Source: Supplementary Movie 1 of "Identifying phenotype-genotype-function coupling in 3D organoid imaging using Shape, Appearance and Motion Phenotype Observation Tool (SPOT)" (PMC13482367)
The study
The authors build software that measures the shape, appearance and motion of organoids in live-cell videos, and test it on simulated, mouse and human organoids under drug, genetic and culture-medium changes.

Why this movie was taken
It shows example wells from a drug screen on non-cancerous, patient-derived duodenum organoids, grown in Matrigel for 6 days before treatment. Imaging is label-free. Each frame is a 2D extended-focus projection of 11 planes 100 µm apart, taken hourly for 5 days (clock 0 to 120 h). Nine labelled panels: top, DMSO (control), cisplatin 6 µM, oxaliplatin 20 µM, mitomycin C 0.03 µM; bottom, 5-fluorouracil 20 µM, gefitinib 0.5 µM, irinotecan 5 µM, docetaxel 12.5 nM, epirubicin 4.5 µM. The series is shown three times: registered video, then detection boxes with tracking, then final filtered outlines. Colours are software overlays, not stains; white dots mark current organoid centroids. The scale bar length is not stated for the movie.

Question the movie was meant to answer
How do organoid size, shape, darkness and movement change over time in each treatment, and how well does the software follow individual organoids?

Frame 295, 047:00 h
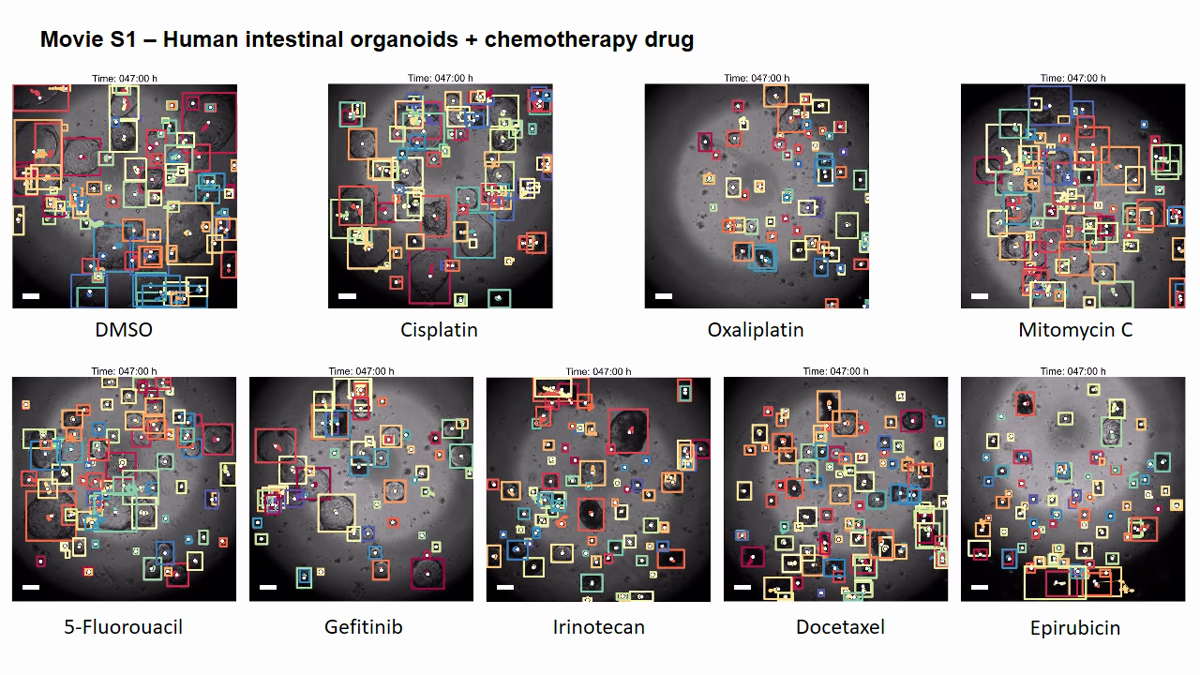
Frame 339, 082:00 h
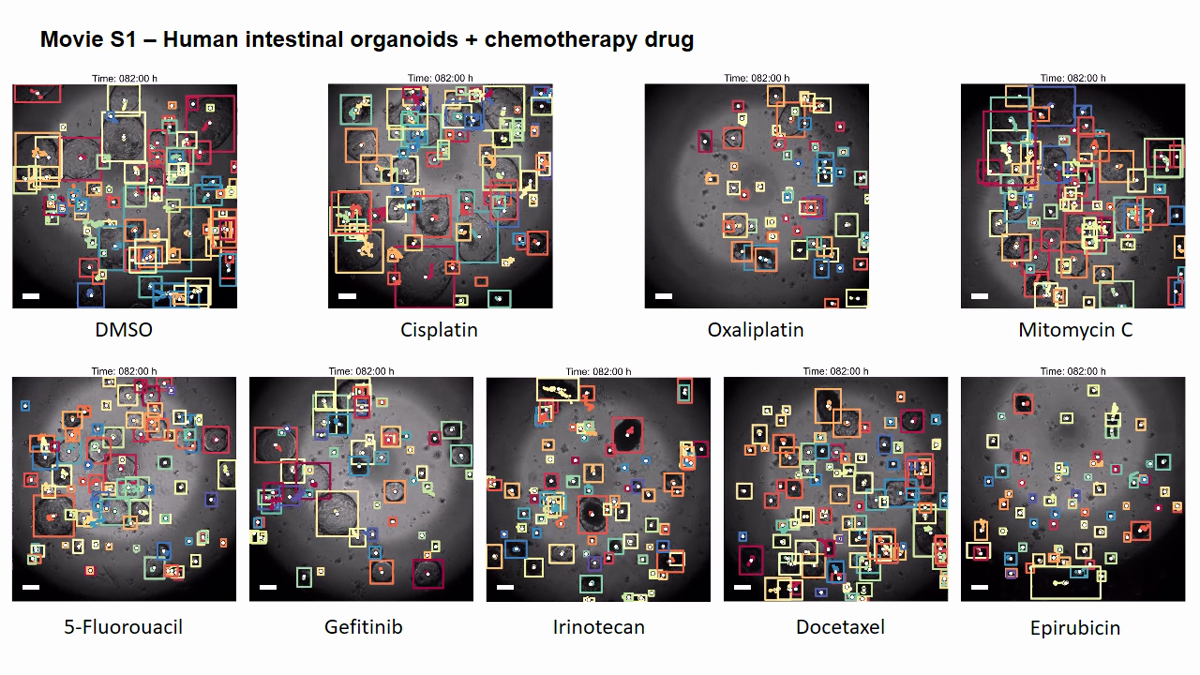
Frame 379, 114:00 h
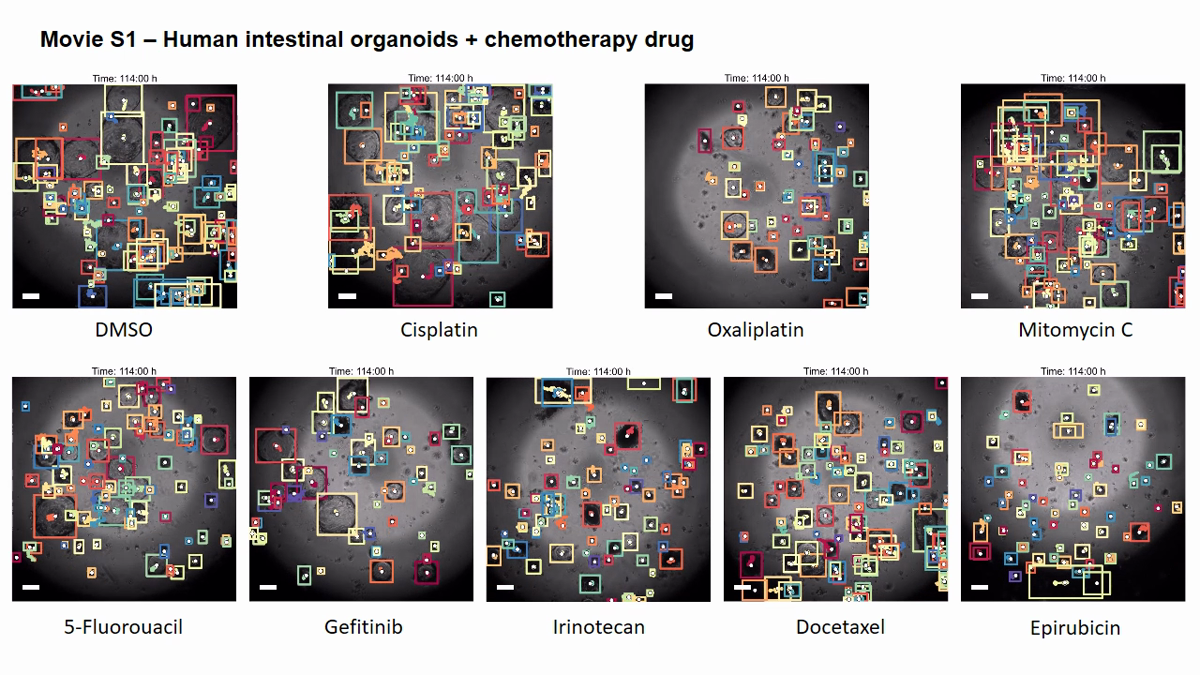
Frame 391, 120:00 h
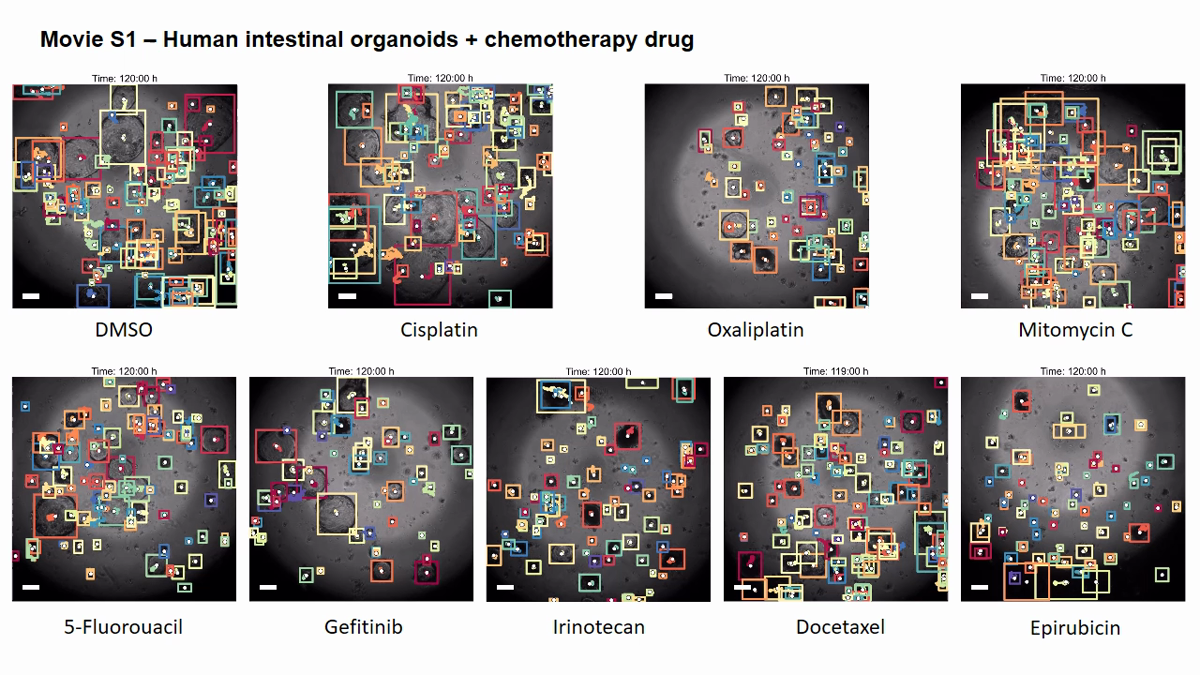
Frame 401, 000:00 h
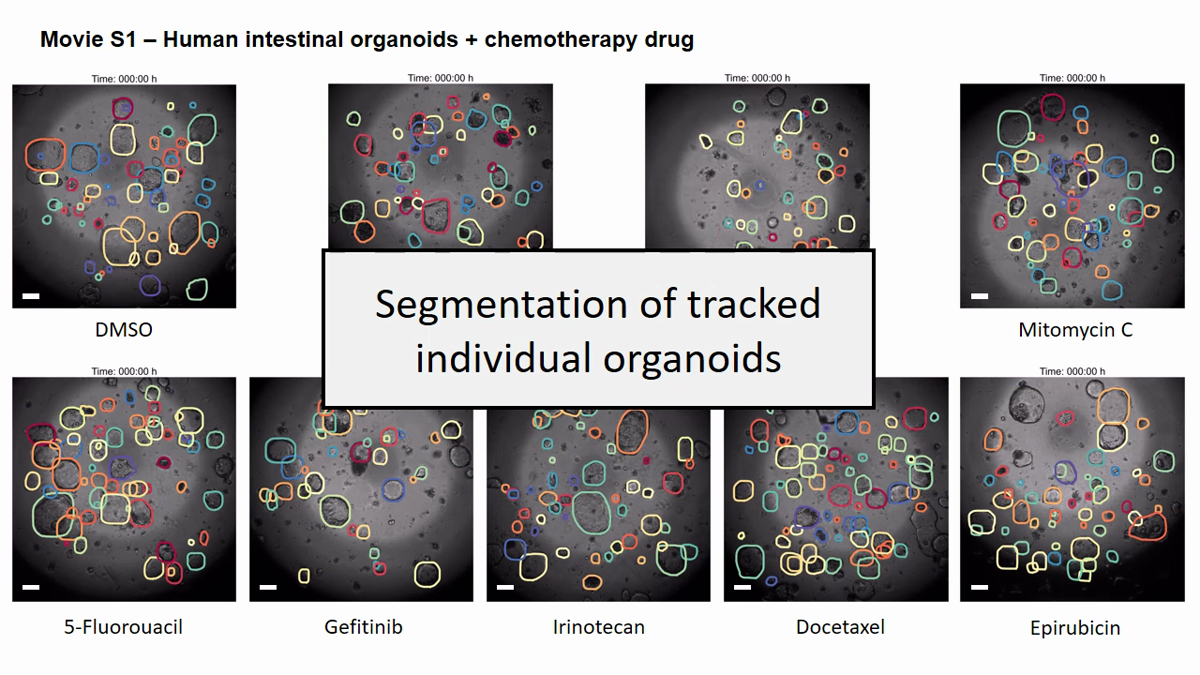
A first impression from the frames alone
A clear rim reopens around a dark core after apparent death. Seen, from earlier notes: the compact mass opens a clear rim between core and wall at 69 to 82 h and briefly at 91 to 95 h, then compacts. Inference: a thin surviving outer epithelium may reseal and pump fluid around packed dead cells, so darkness would not mean that the whole organoid is dead. Shrinkage of the core, or passive swelling as debris breaks down, could look similar. The repeat makes passive decay less simple but does not exclude it.

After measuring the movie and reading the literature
Drug-darkened gut organoid keeps filling and bursting
One human gut organoid that turned black under irinotecan, and looks dead, twice swelled slowly away from its dark core and snapped shut, which suggests, without proving it, that its outer layer could still seal and take in fluid.

What cannot be tested here comes first: this well has no live/dead dye, barrier dye or transport block, so living cells and ion pumping are inferred.

Under 5 uM irinotecan, one large clear organoid collapses at 30-33 h and fills with opaque material; by 44-49 h it is black to its edge. On a single frame it would be scored dead. The first reader saw a clear rim reopen around this core, and that is correct.

The wall moves from 14.5 px at 66 h to 17.75 px at 83 h and the rim closes in one sampled step at 85 h. It refills to 17.75 px at 96 h and closes at 98 h. The core also compacts, by about 1.25 px in the first opening and 0.5 px in the second, so it contributes; but the wall supplies most of the widening, 3.25 of 4.5 px and 2.75 of 3.25 px. The contraction at 104 h is not reversed.

Slow out and sudden in is ordinary for epithelial cysts: fluid enters, the wall leaks, then reseals. The same organoid did it while clear, as do clear neighbours. By eye, 4 of 9 dark irinotecan crops and 4 of 11 docetaxel crops re-open after darkening, and 0 of 11 epirubicin crops show a clear cycle. That contrast is unblinded, one well per drug, and an automated count contaminated by neighbours does not confirm it (5 of 10, 7 of 12, 2 of 7). I make no claim about drugs.

The best explanation is continued fill-and-burst cycling of an outer layer that still seals, around packed debris. Debris breakdown could supply the osmotic pull instead of pumping, and is not separable here. Collapses in this well coincide somewhat more than chance, so an outside disturbance may help to time the bursts.

The source paper reads dark lumens as death and reports pooled cluster transitions; in Fig. 3 and by keyword I found no rims or refilling. Its death-marker screen did not include irinotecan. Inflation and sudden collapse are already described and modelled in organoids (PMC7903752). What is left is the setting: the cycle can outlast drug-induced opacity, in this organoid at least. It still ends small and dark, so this is not recovery.

The deciding test is live/dead and membrane stain in z-stacks with dextran exclusion at rim opening, with and without CFTR or Na/K-ATPase block.

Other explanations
1. Core shrinkage inside a fixed wall as the whole cause (below 3%): the wall supplies 3.25 of 4.5 px and 2.75 of 3.25 px of the widening. As a contributor it is seen.
2. Passive osmotic swelling from debris breakdown, in a wall that seals but does not pump (about 20%): fits a slow rise; rupture could give the drop. It needs quick resealing to refill from 87 h. Clear neighbours cycle without a packed core, which favours pumping but does not exclude this here.
3. Another cyst overlapping in projection (about 5%): the rim is concentric and moves with the outline.
4. Focus, registration or illumination artefact (about 3%): unlikely to move one wall for 9-17 h and return it in a step.
5. Outside trigger of collapse (may add to any of these): in 7 chosen irinotecan organoids collapses coincide within 2 h in 0.39 of cases against 0.24 under circular shifts, p=0.001; several wells show frame-change peaks at 95-98 h, and wells correlate at 0.42-0.69. Events and organoids were my choice and shared encoding adds correlation. It could time the bursts, not the refilling.

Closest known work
PMC7903752 (Hof et al. 2021; opened by keyword) is the nearest: pancreas and cholangiocarcinoma organoids inflate then suddenly collapse ('size oscillation'), modelled as secretion, pressure, rupture; potentially dead cells collect in lumens. Same: the sawtooth and the likely mechanism. What is left as new: the cycle continuing around an opaque core after drug-induced darkening, in human duodenum organoids.
PMC8664257 (Hydra; abstract only): osmotic inflation/deflation cycles; other organism, no dead core.
PMC10937908 (OrgaSegment; abstract only): CFTR-dependent fluid secretion read from organoid size; not after drug damage.
PMC9137096 (abstract opening only): telling surviving organoids from surrounding dead cells after treatment; not a luminal core.
Tallapragada et al. 2021 on inflation-collapse in intestinal organoids is from memory; searches 27 and 33 did not find it, so it is a lead only and may narrow the novelty further.

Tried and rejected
- Automated census: timed out once. Second version, rise and drop both met: irinotecan 5 of 10, docetaxel 7 of 12, epirubicin 2 of 7, cisplatin 5 of 6, mitomycin C 4 of 5, oxaliplatin 1 of 7, 5-FU 2 of 3, gefitinib 0 of 2, DMSO none dark. Overlapping neighbours contaminate it (rise ratios up to 6), so it supports no drug contrast.
- Crops scored by eye instead, unblinded; one epirubicin crop shows a ring. Some crops overlap.
- Gradient wall fit: fails early for the central organoid (radii near 5 px at 19, 20, 26 h). It also returned drops (3, 3, 5) and rises (4, 15, 7) in three epirubicin objects, two with obvious fit jumps; I did not check these by eye one by one.
- Movie 2 p53-/- body with a rim: looks like a phase halo with focus drift; not counted.
- Movie 4: dark clumps move and overlap.
- Synchronised collapse: a weak hint only.

